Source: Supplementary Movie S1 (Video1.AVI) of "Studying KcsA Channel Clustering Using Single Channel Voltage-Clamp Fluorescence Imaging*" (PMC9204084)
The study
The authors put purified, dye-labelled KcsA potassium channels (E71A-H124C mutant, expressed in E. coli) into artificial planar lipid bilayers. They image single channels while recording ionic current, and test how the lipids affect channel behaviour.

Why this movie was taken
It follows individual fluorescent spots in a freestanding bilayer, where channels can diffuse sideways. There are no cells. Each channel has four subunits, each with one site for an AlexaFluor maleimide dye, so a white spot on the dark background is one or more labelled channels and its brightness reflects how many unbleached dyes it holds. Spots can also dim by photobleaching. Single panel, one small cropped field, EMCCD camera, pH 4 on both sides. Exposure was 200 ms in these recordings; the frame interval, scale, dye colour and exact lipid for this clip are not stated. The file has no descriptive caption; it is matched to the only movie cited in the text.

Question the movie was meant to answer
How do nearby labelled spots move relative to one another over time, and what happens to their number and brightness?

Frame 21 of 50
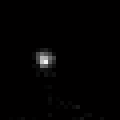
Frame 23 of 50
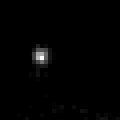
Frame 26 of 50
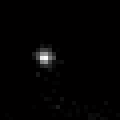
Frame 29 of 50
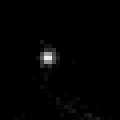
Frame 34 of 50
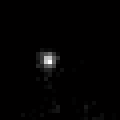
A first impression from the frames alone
The fast weak source appears to lose its mobility on joining the slow bright source. Seen: before merging, the weak source moves about one spot width per five frames, while the bright source moves little in frames 10 to 16. After frame 21 the weak source never reappears. The merged spot moves several-fold more slowly than the weak source had, yet it keeps roughly the summed light and extra width of both sources up to about frame 37. Inference: if the weak source were still diffusing at its old pace, it should have left the blur within a few frames, so joint movement for about seventeen frames favours association or a shared confinement over chance. Established: diffusion in freestanding bilayers depends only weakly on inclusion size (PMC6023006), so size alone should not make the two sources this different. One of them may be clustered, locally restrained or carried by flow. Chance proximity is not excluded.

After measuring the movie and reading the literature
Faint channel spot joins a brighter, clustered one
In one filmed event, a faint spot of potassium channels meets a brighter spot, probably already a cluster, and no second spot is seen again in the clip; the paper already shows this joining, and whether it slowed the faint spot cannot be settled.

Tests that came out against the claim come first. This is one event in one movie, chosen by the authors because it fused. The idea that a fast faint source abruptly loses its mobility on joining a slow bright one depends on the frames compared. Over all frames before merging (3-19) the two sources do not differ (ratio 1.6, p=0.48 two-sided); the striking contrast in frames 10-19 is p=0.077 once the choice of window is counted. The bright spot slowed about ninefold near frame 10, before contact, and the merged spot moves more, not less, than the bright spot did just before merging. The faint spot's approach is straighter than Brownian motion allows (p=0.002), so flow may contribute. Figure 3A then shows the merged spot travelling another 7-8.5 pixels by 20 s, read by eye, so no lasting slowing is shown.

The seventeen shared frames are also weaker evidence than proposed: independent pairs stay unresolved that long in 5-52% of simulations, and for 30 frames in 0.5-26%.

What is seen: the gap closes from 7 to 4 pixels, then one spot remains in 30 of 30 frames. Light rises from 1538±80 (bright) plus 249±51 (weak, underestimated) to 1891±100, then falls to 1690±67. Peak brightness did not rise as it should for coincident sources, and the extra width is unexplained. The merged spot is slower than the faint spot's average (lag-5 ratio 4.8, p=0.010; 4.45, p=0.017 after removing drift), but at lag 3 drift removal weakens this to p=0.086.

Association or shared confinement is the best reading of this event, about 0.7, helped by Figure 3A, where raised light lasts until about 15 s (chance 0-6%). Intensity then returns to the bright-only level, so late bleaching or departure is open. Cause, binding and microdomain are untested; unclipped data, two colours and many unselected encounters are needed.

The paper already reports the joining, the summed light and collective diffusion (Figure 3A), and slower clusters than singles (Figure 1G). All five figures were viewed; Figures 4 and 5 do not show this event. Merging with a drop in mobility is already described for perfringolysin O (PMC10086847). What remains is small: on the paper's own scale the bright spot is 10-20 channels, so this is probably a small source joining a cluster, not two single channels forming a dimer.

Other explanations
1) Chance overlap of independent diffusers: about 0.15. Against it, 30 frames together (0.5-26% by chance) and 0-6% for about 57 frames; for it, event selection and the wide range at low Drel or coarse resolution.
2) Flow or drift: about 0.4 as a contributor to the mobility contrast. For: directed approach (p=0.002), correlated y steps (p=0.046), later long travel. Against: weak/merged contrast survives drift removal at lags 1 and 5, but not at lag 3 (p=0.086). Shared flow or a common trap could also keep two unbound sources together.
3) Weak source bleached or left soon after frame 21: about 0.1. Against: light stays high to frame 37, and the dip after 38 has a counterpart in Fig. 3A that recovers. For: merged light 38-50 (1690) is only slightly above the bright spot alone in frames 3-9 (1578), and peak amplitude never rose. In Fig. 3A intensity returns to about 32k, the bright-only level, after about 15 s, so late loss is open.
4) Two sources kept about 1 um apart: about 0.05. Excess width is real, but composites of real frames do not reproduce it at any separation (0.87-0.98 vs 1.09) and the spot is not elongated (1.10-1.12 vs 1.22-1.28). Focus or blur change is a better reading.
5) Display artefact: clipping and 6-bit levels limit photometry; simple per-frame scaling not supported (r=-0.13).

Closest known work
PMC10086847 (opened): nearest for the mobility claim. Perfringolysin O in droplet interface bilayers: two mobile complexes merge, show a concomitant decrease in mobility, then diffuse as one. Same kind of event, analysed over several merges, with stoichiometry; the protein is a pore-forming toxin, not KcsA, and sudden D drops also occurred independently of stoichiometry.
PMC9204084 (opened; source): this same event, joint movement and summed intensity; cluster D below single D as populations.
PMC11192074 (opened): freestanding-bilayer tracking of membrane proteins, D about 0.8-1 um2/s, weak size dependence; no merging in passages read.
PMC6023006 (opened): logarithmically weak size dependence, as the reader said.
PMC8629795 (opened): co-localisation times compared with coincidental encounters, in cells.
PMC7177331 (opened): review of KcsA clustering; no tracked merging in passages read.
LEFT AS NEW: only that this single KcsA event may be a small source joining a cluster, and that its mobility change is window-dependent.

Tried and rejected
Mobility loss as a clean step at fusion: rejected; the bright spot slowed near frame 10, weak and bright do not differ over all pre-merge frames, and the hindsight window is p=0.077 once window choice is counted. My own first wording that the bright spot 'is the faster one' in frames 3-10: reduced to nominal (p=0.10). My first chance range for 17 frames (5-24%) used only a 3 px resolving distance; widened to 5-52%. My use of about 77 frames: narrowed to about 57, since Fig. 3A light falls to bright-only level after about 15 s. Two-emitter fits after frame 21: second component small or unstable, no weak position readable. Width as evidence of separation: not reproduced. Per-frame scaling: not supported. A check returned nothing and was rerun.

